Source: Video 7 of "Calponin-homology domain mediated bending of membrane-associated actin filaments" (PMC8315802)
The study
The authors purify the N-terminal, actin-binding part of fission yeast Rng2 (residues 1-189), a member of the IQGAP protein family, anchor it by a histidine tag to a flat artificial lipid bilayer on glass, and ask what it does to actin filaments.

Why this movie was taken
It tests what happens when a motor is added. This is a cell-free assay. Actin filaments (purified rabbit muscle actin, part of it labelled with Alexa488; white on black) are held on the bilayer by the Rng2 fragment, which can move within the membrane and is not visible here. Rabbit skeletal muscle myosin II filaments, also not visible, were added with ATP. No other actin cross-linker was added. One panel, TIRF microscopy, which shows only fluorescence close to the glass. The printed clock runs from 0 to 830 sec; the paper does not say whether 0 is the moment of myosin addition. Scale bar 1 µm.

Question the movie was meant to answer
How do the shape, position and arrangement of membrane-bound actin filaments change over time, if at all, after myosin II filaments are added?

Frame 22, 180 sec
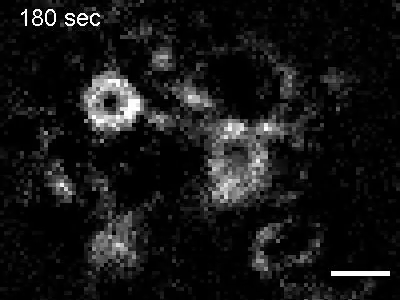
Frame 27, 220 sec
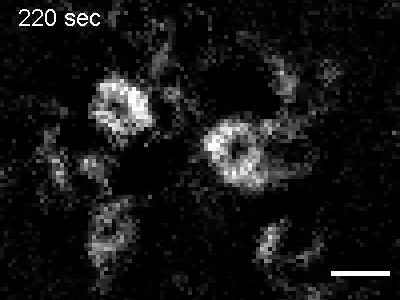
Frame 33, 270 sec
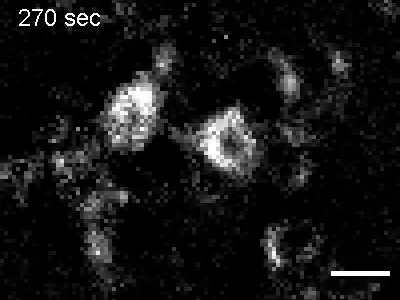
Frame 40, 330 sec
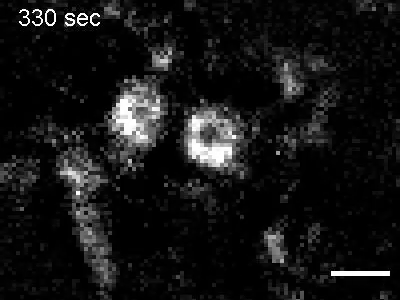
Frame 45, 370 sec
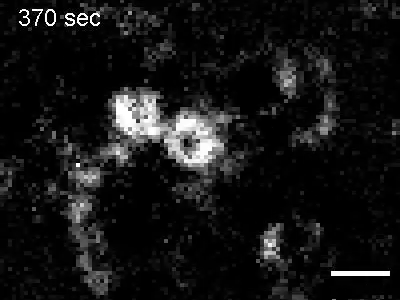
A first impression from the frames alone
Two separate rings draw together across the membrane, bridge and merge. Seen: the ring centres close from about 2.4 µm to about 1 µm by 370 sec. Both rings move toward each other between 180 and 270 sec. The second ring then moves faster at 350-370 sec as a thin bridge appears, and keeps its open centre while it travels. A shared dense bar forms by 400-420 sec and the second ring is gone by 470 sec. Inference: opposite movements rule out field drift, so sparse linking filaments pulled by myosin probably carry force between whole rings whose tethers slide in the fluid membrane. It suggests that nearby contracting rings tend to coalesce, as actin nodes are thought to do in fission yeast. It is only one pair.

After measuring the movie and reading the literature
One pair of actin rings draws together
In the one pair that could be followed, two actin rings on an artificial membrane moved steadily towards each other in the presence of a motor protein, touched, and later collapsed into one irregular clump; what pulled them was not tested.

The cause of this event could not be tested: myosin is not imaged, there is one pair, and no control of equal length without myosin exists. What can be measured is the motion. In 1 of 1 pair, two actin rings close from 2.57 µm at frame 20 to 0.96 µm at frame 46, with 25 of 26 steps closing, at a steady 7 nm/s. Separation does not depend on drift, and the rings move in opposite directions, first mostly ring 1, later mostly ring 2. A bridge lights up at frames 44-45.

Two parts of the first reading need changing. The second ring is not clearly gone by 470 s: a hole can be followed from it to frame 72 (590 s), in 14 of 16 distinct frames between 52 and 70, although the two gaps leave room for a re-formed hole. Around frames 63-67 the pair is a figure of eight with two openings. Collapse into an irregular mass follows. Nor is a link visible throughout. At frames 37-40 the gap is no brighter than many other directions around the rings while closing continues, although it is still brighter than strips to either side.

The best-supported cause, at about even odds, is shared ancestry. Both rings arise along one bright arc (by eye), and the actin above the gap fades as they approach. Myosin, which the authors suggest acts as motor and cross-linker in single rings, would shorten what remains while mobile tethers slide. The main rival is that each ring is propelled along its own strands and they meet by chance; the dark gap favours this, the constant closing disfavours it. Video 1, without myosin, does not decide: eight positions moved 0-0.14 µm in about 30 s, overlapping the 0.05-0.25 µm of single rings here.

A general tendency of nearby rings to coalesce is not supported. The one neighbouring loop measured went from 1.64 to 2.20 µm away from ring 2, two loops in Video 8 seem to part, and separate rings are plentiful at 20 minutes.

The paper pictures the approach and contact in Figure 3-figure supplement 5A as sliding, without stating that rings join. Merging of actomyosin aggregates within isolated contractile rings is known, as is sliding collapse of a ring in vesicles. What is left is a single example with whole rings on a flat bilayer, of modest interest until many pairs and labelled myosin are recorded.

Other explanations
1. Each ring is propelled along its own strands and they meet by chance (about 37%). For: ring 2 leaves a trailing arc at 230-260 s, ring 1 has strands at upper right and lower left, the gap is near background at frames 37-40, and the authors describe filaments 'propelled' by myosin. Against: constant closing even while ring 1 stalls.
2. Centre shift from each ring contracting towards an attached side (about 8% as main cause; surely contributes). For: ring 2's fitted radius falls from 28 to 17 px. Against: both its edges move left, about 215 to 182 and 271 to 215 px.
3. Passive diffusion (about 4%): 25 of 26 negative steps speak against it; no matching long control exists.
4. Stage drift (about 1%): cannot change the separation. The lower-right reference is imperfect: its centroid wandered about (+0.19,-0.19) µm over frames 20-44, while registration gave at most about 4 px over frames 28-48.
5. General attraction between nearby rings: not supported. 1 of 1 neighbouring loop ended farther away, Video 8 may show a separation, and many distinct rings, some touching, remain at 20 min in Fig 3-S5C.

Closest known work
Nearest opened: PMC9618044 (passages). In isolated contractile rings without turnover, neighbouring myosin aggregates move together and merge hierarchically, and occasionally split. Same: merging of connected actomyosin condensates. Differs: aggregates within one cell-derived ring. Left as new: two whole rings, on a flat bilayer, without added cross-linker, in one pair.
PMC8315802 (source, opened): same event pictured and called sliding/translation; joining not stated.
PMC8050101 (opened, passages): with myosin, a ring-like structure slides along a vesicle membrane and collapses into one condensate. Differs: bundler present, one ring.
PMC7616522 (opened, passages): myosin II on bilayer-tethered actin gives contractile flows and asters. Differs: other linker, no rings.
PMC5584170 (opened, passages): ring components cluster instead of contracting when actin polymerization is lacking.
PMC5614989 (search abstract only): search-capture-pull reconstituted, the node analogy.
No report of two whole actin rings joining was found, but the search was limited to open papers' titles and abstracts.

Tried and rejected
Centroid windows failed after frame 44 by capturing both rings; replaced by the two-ring fit. Registration on the upper-right arc failed after frame 32 because the arc changed shape. A bridge present throughout, suggested by side-strip comparison, did not hold at frames 37-40 in the all-directions control. 'Second ring gone by 470 s' rejected. My earlier claim of a double loop lasting at least 100 s is withdrawn: two openings are clear only around frames 63-67. My earlier use of Video 1 as evidence for myosin is withdrawn because the ranges overlap. No repeat in Video 8.

